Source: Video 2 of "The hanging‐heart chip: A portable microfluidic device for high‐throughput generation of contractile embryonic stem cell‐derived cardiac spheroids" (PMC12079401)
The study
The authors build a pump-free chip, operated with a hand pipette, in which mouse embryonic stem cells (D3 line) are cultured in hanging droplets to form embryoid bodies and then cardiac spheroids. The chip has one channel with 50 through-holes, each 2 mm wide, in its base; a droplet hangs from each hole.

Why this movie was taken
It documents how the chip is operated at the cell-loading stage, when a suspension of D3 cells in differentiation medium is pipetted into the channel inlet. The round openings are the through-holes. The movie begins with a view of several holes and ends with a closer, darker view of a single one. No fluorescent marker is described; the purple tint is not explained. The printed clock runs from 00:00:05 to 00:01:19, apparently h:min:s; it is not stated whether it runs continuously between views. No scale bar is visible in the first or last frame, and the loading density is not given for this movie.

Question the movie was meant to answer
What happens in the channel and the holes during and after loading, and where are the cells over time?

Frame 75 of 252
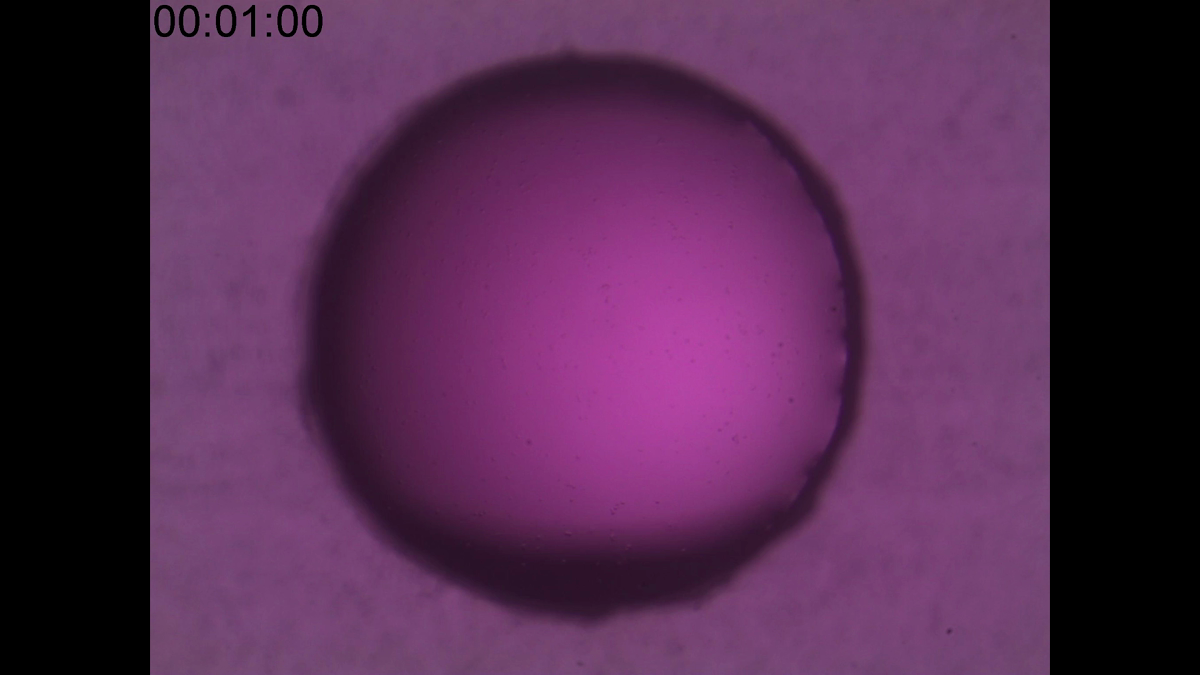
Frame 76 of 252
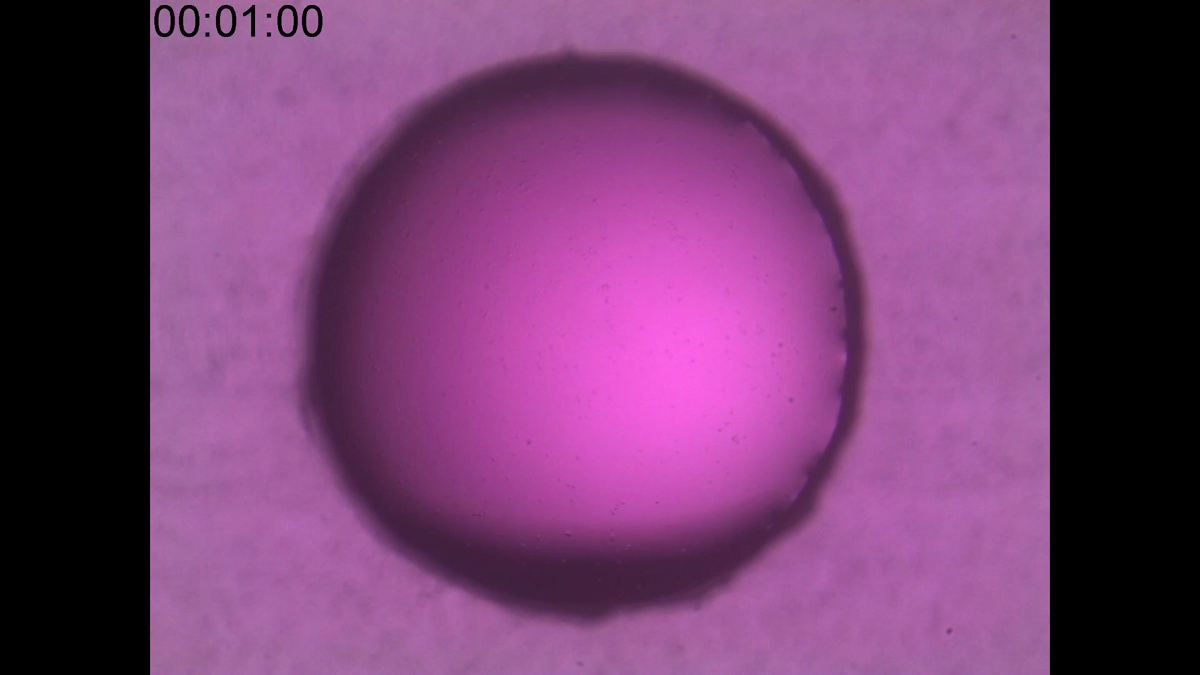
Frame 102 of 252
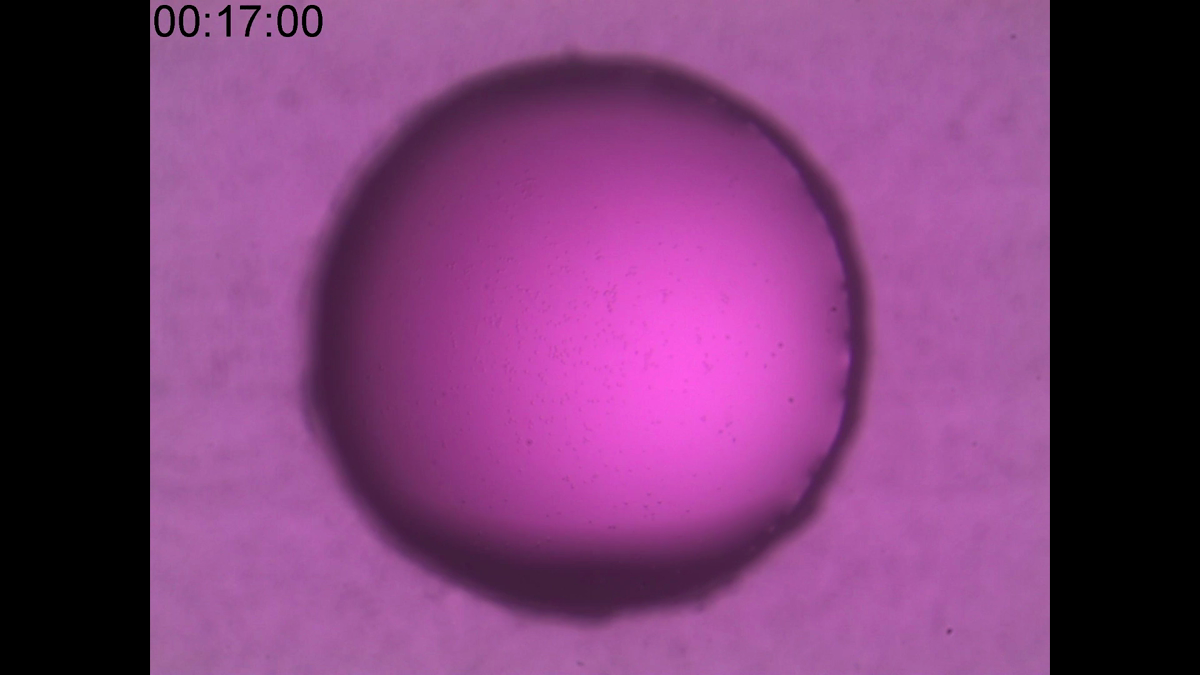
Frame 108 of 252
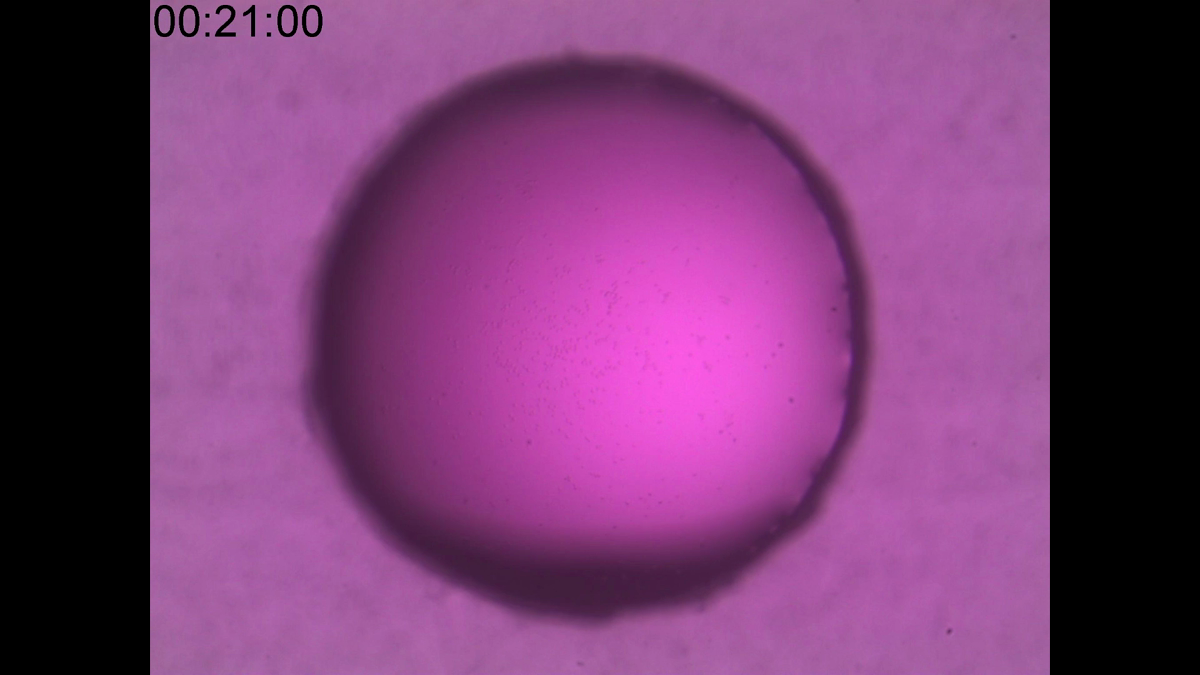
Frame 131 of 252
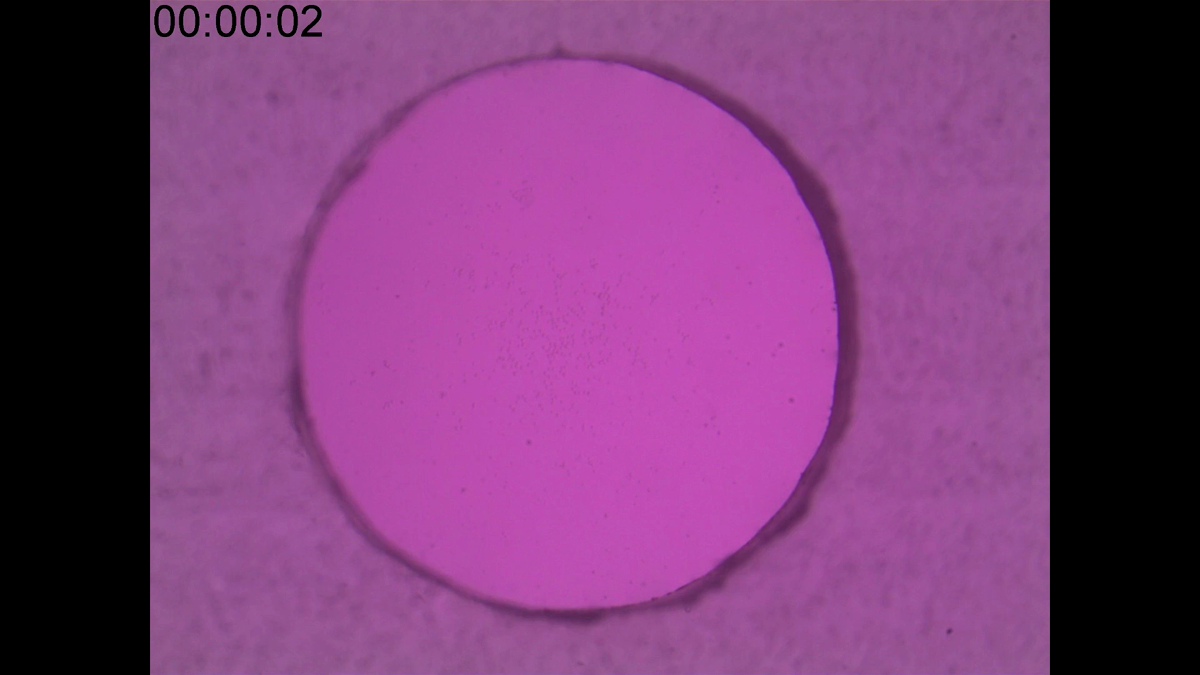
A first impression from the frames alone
Inward sliding at about 6% per minute stops when the droplet is repeatedly flattened, so washing may postpone first cell contact. Seen: landed specks converge by about 6% of their distance per minute while the droplet stays bulged (to frame 108). They then show almost no net contraction over the wash, whose surface is flat about half the time. Inference: the layer was close to contact. Core neighbours about 20 µm apart would reach about 10 µm (one cell width) in about 12 min at that rate (ln 2/0.06). About 400 cells with a half-radius of 0.26 mm would reach a packed monolayer in about 20 min. The summary cites gathering over about 2 h in the paper's other time-lapse. If that droplet held similar cell numbers, gathering there is slower than this extrapolation, perhaps because the post-wash droplet is flatter or because touching cells resist sliding. Wash timing and final droplet volume could then set when cadherin contacts begin, which the background does not mention.

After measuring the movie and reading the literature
Settled cells stop drawing together during the wash
In the one droplet filmed, settled stem cells drew together by about 4-6% per minute while the droplet bulged and showed almost no net drawing-in across a 78-second wash that repeatedly flattened it; whether this delays clumping was not tested, and the time lost is tiny beside the hours that clumping takes.

The claim that washing postpones first cell contact was not testable here: no droplet is held flat, no washed and unwashed pair is filmed, and no embryoid body is traced to its wash history. The one indirect check, on time scale, goes against it. What can be tested is the motion itself, in one droplet and one wash.

Stem cells loaded into this chip fall onto the curved lower surface of a hanging droplet and slide toward its lowest point. With static dust removed, the layer contracts by 5-6.4% per minute in 10 of 10 one-minute steps between minutes 7 and 17. A synthetic 6% is recovered. Per-cell tracking agrees but shows the pace easing to about 4% by minute 21, under constant shading.

Across the wash's five flat spells, 128 of 153 specks followed from first to last give -0.24% (CI -0.50 to -0.02), by a method that recovers a synthetic 2.4%. Removing static-looking specks changes nothing. Only about 2% was expected, since curvature-weighted bulged time is 41%. Not every measurement says zero: the innermost core gives +0.47% (CI -0.04 to 0.97, 53 of 60) and the first to second bulge gives +0.52% (CI 0.23 to 0.80, 36 of 38), though first to fourth gives +0.13%. Net contraction was therefore small, not proven to be nil. The layer also widens by about 8% in 4 of 4 bulges and returns, so most of the jump between the settling and wash views is shape change.

The likeliest cause is gravity on a slope: no curvature, no sliding. This is inferred. Flatness comes with pipetted flow, and the missing 2% suggests that flow or stretching contributes.

The consequence fails on scale. At most 1.3 minutes of sliding is lost, then the droplet is refilled. In 4 of 4 droplets of video 3 gathering takes hours, starting from a wider layer than here (446-519 against about 250 µm) and narrowing slowly while cells are far apart. Extrapolating 6% per minute to contact in 12-20 minutes is unsafe; why video 3 is slower cannot be told.

The paper already states that curvature lets cells slide and that low pressure yields several bodies. The nearest other paper opened, PMC6272923, held pressure higher for the first three hours of gathering. Figures 3 and 4 compare densities and methods, not wash histories. What remains is a rate for a stated mechanism, and its near-absence across one wash in one droplet.

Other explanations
1. Crowding or early adhesion stops sliding. For: rate already easing from about 6 to 4%/min before the wash. Against: median core spacing about 20 µm, roughly two cell widths; the easing is far smaller than a drop to zero. The core, where cells are closest, is not slower than the outer ring: +0.47% against -0.34%. About 10-15%.

2. Refill flow and repeated 8% stretching cancel sliding. For: the outer ring (50-110 px) ends slightly spread, -0.34%, CI -0.56 to -0.10; first-to-fourth bulge shows none of the expected contraction. Against: layer shift is within about 1 px and most specks are re-found, so disturbance is gentle. About 30%.

3. Clip too short to tell. Against: 2.4% would have been seen. For: only about 2% was expected, so the effect is small in absolute terms.

4. Static dust or compression pulling the estimate to zero. Against: removing static-looking specks leaves the result unchanged; cells shift 8-10 px between bulged and flat and are re-found. Under 5%.

5. The 8% change is optical magnification, not stretching. Cells on the surface should not be displaced by refraction there, and a cap about 0.4 mm high would stretch the right amount (inference). Not settled.

6. Video 3 gathers slowly because of the wash. Cannot be told: its time zero relative to wash is not given. In 4 of 4 droplets its layer starts wider (446-519 µm) than here (about 250 µm) and its half-radius falls by about 0.4-0.7%/min in the first hour. It is slow while cells are still far apart, which speaks against 'touching cells resist' as the cause of the early slowness. Half-radius of detected specks is not the same measure as tracked contraction, and scaled matching failed there.

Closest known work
Nearest apart from the source: PMC6272923 (Wu et al. 2016; passages read). Same: hanging-drop EB chip, droplet height linear with pressure, cells gather at the apex because of droplet shape, head kept higher for the first 3 h; 16.2% of wells had satellite EBs. Differs: no cell tracking, no wash that flattens droplets. Left as new: a contraction rate and its near-absence across one wash, n=1 droplet.
PMC12079401 (source; passages read): states curvature-driven sliding; no rate, no wash comparison.
PMC11484691 (passages read): drop shape against pressure, convex to concave; no sliding kinetics in passages read.
PMC7352343 (passages read): cells collect at drop bottom with medium exchange; no sliding rate in passages read.
PMC9404539, PMC9315978: search results only, not opened.

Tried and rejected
First patch-match field without dust subtraction gave about 0.2%/min because it locked onto fixed specks; replaced. Scaled matching at R=170 px snaps to zero in early and late minutes; only R=50-90 used for rates. Scaled matching in video 3 across 30 min was weak and inconsistent; spread of detected specks used instead, which undercounts crowded cells. Video 3 frames 1-2 are repeats, so times printed in a check run 0.5 h late. True contacts could not be counted because detection imposes a minimum spacing.

